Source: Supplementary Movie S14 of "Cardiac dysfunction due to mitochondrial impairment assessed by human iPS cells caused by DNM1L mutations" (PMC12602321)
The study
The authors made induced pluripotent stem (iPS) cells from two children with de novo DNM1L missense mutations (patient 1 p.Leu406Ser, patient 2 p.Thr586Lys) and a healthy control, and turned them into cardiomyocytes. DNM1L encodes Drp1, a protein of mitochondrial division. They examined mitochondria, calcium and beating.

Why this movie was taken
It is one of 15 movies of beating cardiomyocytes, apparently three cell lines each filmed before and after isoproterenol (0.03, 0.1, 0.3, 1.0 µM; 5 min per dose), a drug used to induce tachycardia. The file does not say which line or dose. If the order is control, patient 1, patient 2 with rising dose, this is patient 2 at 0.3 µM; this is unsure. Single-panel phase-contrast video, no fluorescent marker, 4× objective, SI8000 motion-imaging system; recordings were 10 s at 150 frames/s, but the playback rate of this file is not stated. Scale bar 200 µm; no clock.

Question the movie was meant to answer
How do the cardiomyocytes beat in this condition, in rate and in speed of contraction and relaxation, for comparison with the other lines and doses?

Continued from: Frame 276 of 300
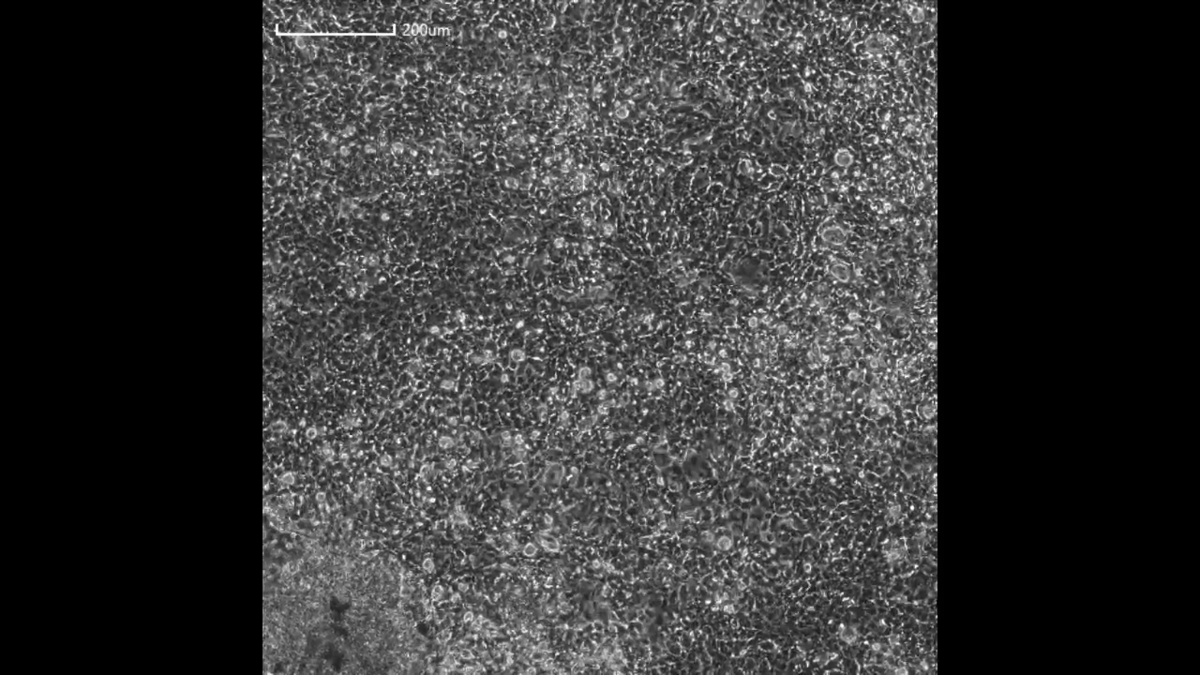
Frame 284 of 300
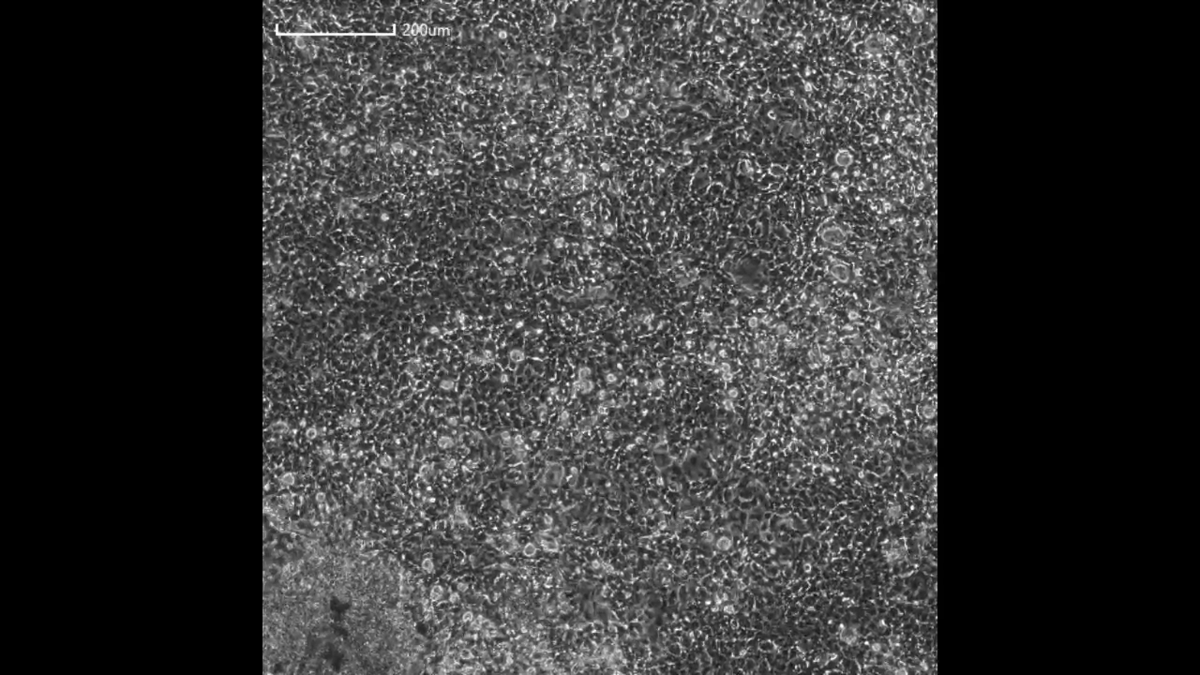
The cardiomyocytes recoil from the contraction that began at frame 271 and come to rest. Borders and round bodies move about 0.6 µm between frames 276 and 284, with most of it done by frame 280, and end about 0.1 µm from where they lay before the beat. The corner patch returns with them.

At real-time playback the recoil takes about 0.2 s, and onset to rest about 0.3 s. Fast early return followed by a slower tail fits calcium being taken up mainly by SERCA first; in another iPS-derived sheet, an early fast and a later slow relaxation were tentatively linked to SERCA and to sodium-calcium exchange [PMC7511828]. Here calcium was not measured, and the small last movements may partly be the image settling, so I would not assign the tail to either.

The near-complete return means that little or no visible shortening is carried into diastole, although steady tension without displacement would not be seen.

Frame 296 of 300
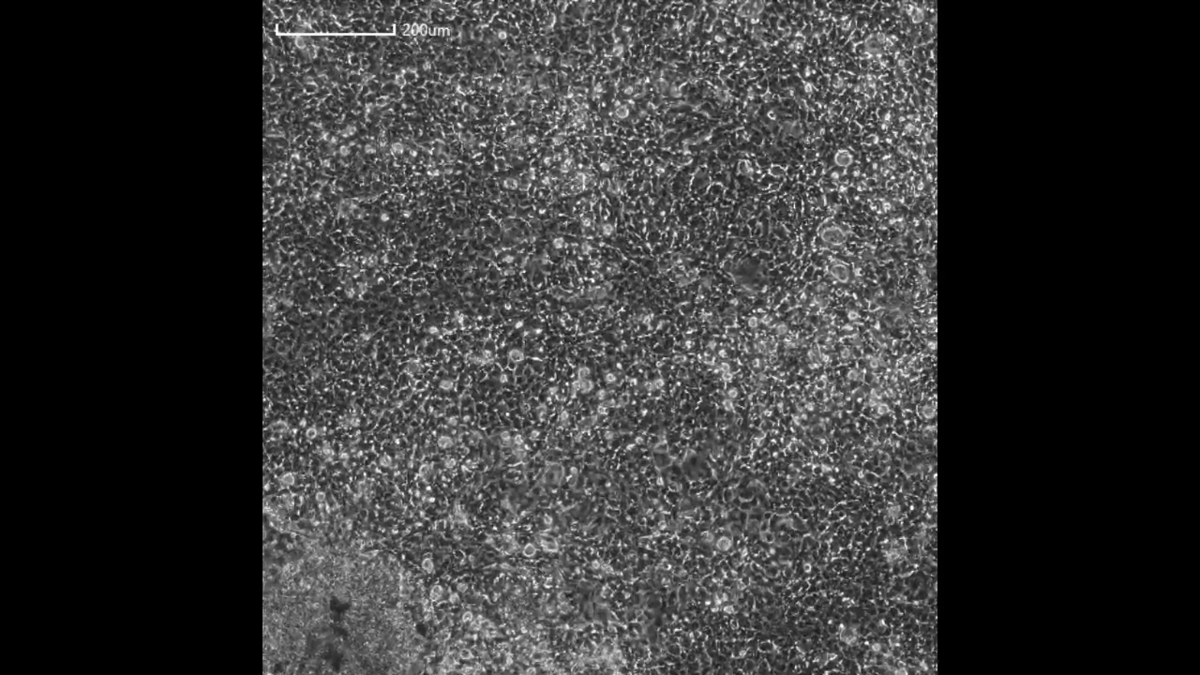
The cardiomyocytes rest until frame 295 and start a new contraction at frame 296. Borders and round bodies hold their places for about eleven frames, then shift about half a micron in one frame, and the corner patch moves by a similar amount. The interval from the previous onset is 25 frames, as before.

The first step combines a shared swing of about 0.4 µm with local shifts in different directions, the same mixture seen at earlier onsets. Cells shortening against coupled neighbours would produce the local part; the shared swing may be the whole area being pulled by tissue outside the field. Stage drift would not repeat in time with the beat.

Calcium has therefore probably just risen across the sheet. The sheet stays intact, and its rate near 71 per minute at real-time playback is unchanged. No Drp1 or isoproterenol effect can be read here without motion-vector traces and the matching baseline.

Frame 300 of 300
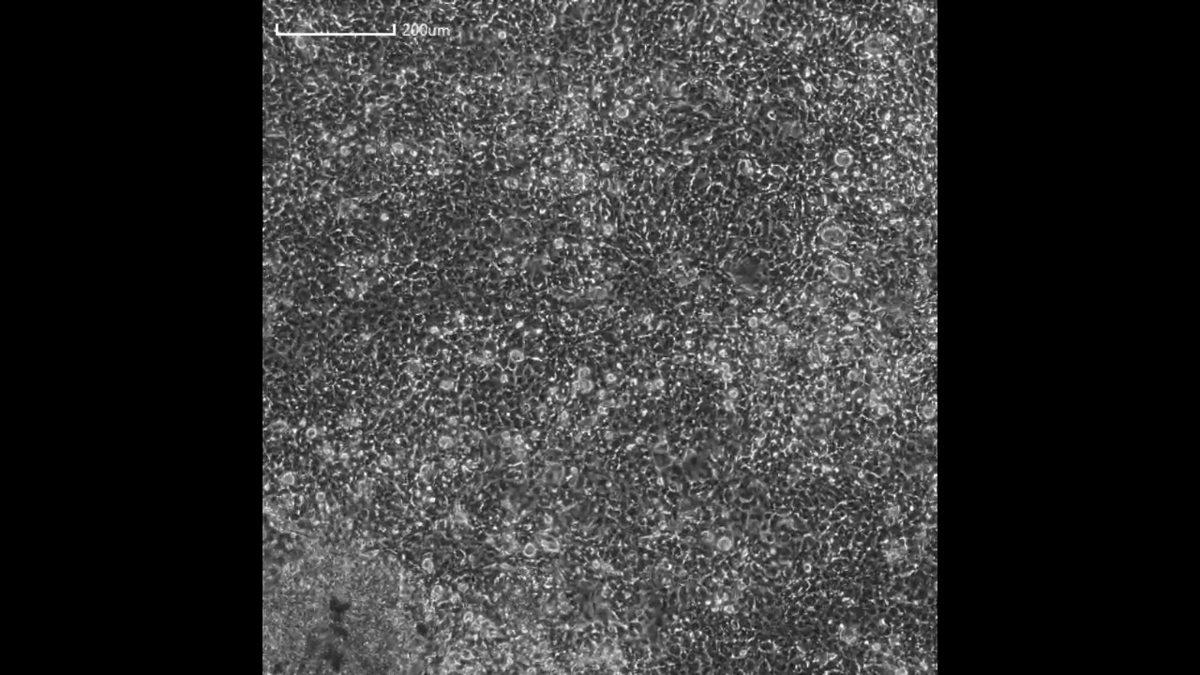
The cardiomyocytes are held in contraction as the movie ends. After the onset at frame 296 they keep moving for two more frames and then almost stop, and at frame 300 borders and round bodies still lie about 0.6 µm from rest, in the pattern typical of a shortened sheet. At the same stage of earlier beats the cells also paused before recoil, so this is probably the peak of the twitch, with calcium raised and cross-bridges attached, rather than diastole. The last frames change a little less than usual, perhaps because the image was updated less.

The recoil of this beat is not filmed. The sheet is intact and its rhythm is regular to the end.

Movement this small is not evidence of weak contraction or a Drp1 defect. A confluent sheet pulls against itself and the dish, so displacement reports the imbalance between neighbours rather than force, and the peak speeds need the original 150-frame-per-second recording, compared with its own pre-drug baseline.

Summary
The cardiomyocytes form a coupled sheet in which spontaneous depolarisation, calcium entry and release, and myosin force typically produce each beat; calcium clearance then permits recoil. They contract twelve times, at about frames 18, 43, 69, 94, 119, 144, 170, 195, 220, 245–246, 271 and 296. Each beat shortens the sheet abruptly, pauses three or four frames later, recoils fastest five or six frames after onset, and is over in about 10 frames. About 15 frames of rest follow.

Typical displacement is only 0.6 µm, with 1–2 µm in the most mobile places, but the same local pattern returns in every beat. The first beat is poorly recorded because the image repeats, and the last ends before recoil. An image refresh at frame 251 coincides with recoil but does not cause the cycle. Beats are alike from start to end, with no visible run-down.

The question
The movie answers the rate well and the speeds roughly. The mean interval is 25.3 frames, about 71 beats per minute if the 300 frames cover 10 s. If every camera frame was kept it would be an implausible 355. Onsets stay within about half a frame of an even rhythm.

Averaged over the field, speed reaches about 19 µm/s in contraction and 14 µm/s in relaxation. Both are lower limits, because the twitch is sampled only about every 33 ms; the contraction peak depends most on where a frame falls.

The same sheet can be recognised in Movies S11 and S15, so it has its own comparisons, although doses rest on file order. S11, probably before drug, shows four beats, at intervals of 1.8, 3.3 and 3.4 s, each with about 11 frames of movement. S15 beats at about 80 per minute. Rate therefore rises along the series, as isoproterenol should make it, mainly by shortening and evening out the rest between beats. Relaxation is no faster here than in S11 (both about 14–15 µm/s). Movie S1, probably the control before drug, moves at about 40 µm/s in both phases, but it is another culture and one field. A Drp1 effect cannot be separated from culture differences with these movies alone.

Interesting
1. Relaxation does not retrace contraction. An area about 300 µm across moves a micron one way, then passes its resting position by more than a micron. Its cells probably relax before their neighbours, which pull them across. I am confident of the motion, less so of its cause. Simultaneous calcium imaging would show whether calcium falls earlier there.

2. The finer-grained corner patch moves as far as the rest, but widens by about 1% in area at each contraction, so it is probably stretched by its neighbours. It may be non-myocytes or weakly contracting tissue that loads the beating cells; tilt of a thick clump is another possibility. Troponin T and vimentin staining of the same field, matched to a strain map, would tell.

3. Onset is nearly simultaneous across the field, about 1.1 mm. This fits gap-junction coupling, but at about 0.2 m/s, as measured in another iPS-derived sheet [PMC7511828], excitation would cross in about 6 ms, so these frames cannot reveal the origin or direction of spread. Optical mapping, with and without a gap-junction blocker, would.

4. The drug series changes rest more than twitch. In another sheet isoproterenol sped up the fast relaxation [PMC7511828]; here no such speeding is visible. Limited calcium reuptake or ATP supply could explain that, but so could coarse sampling. The original 150-frame-per-second traces, with calcium and ATP measurements, would separate these.

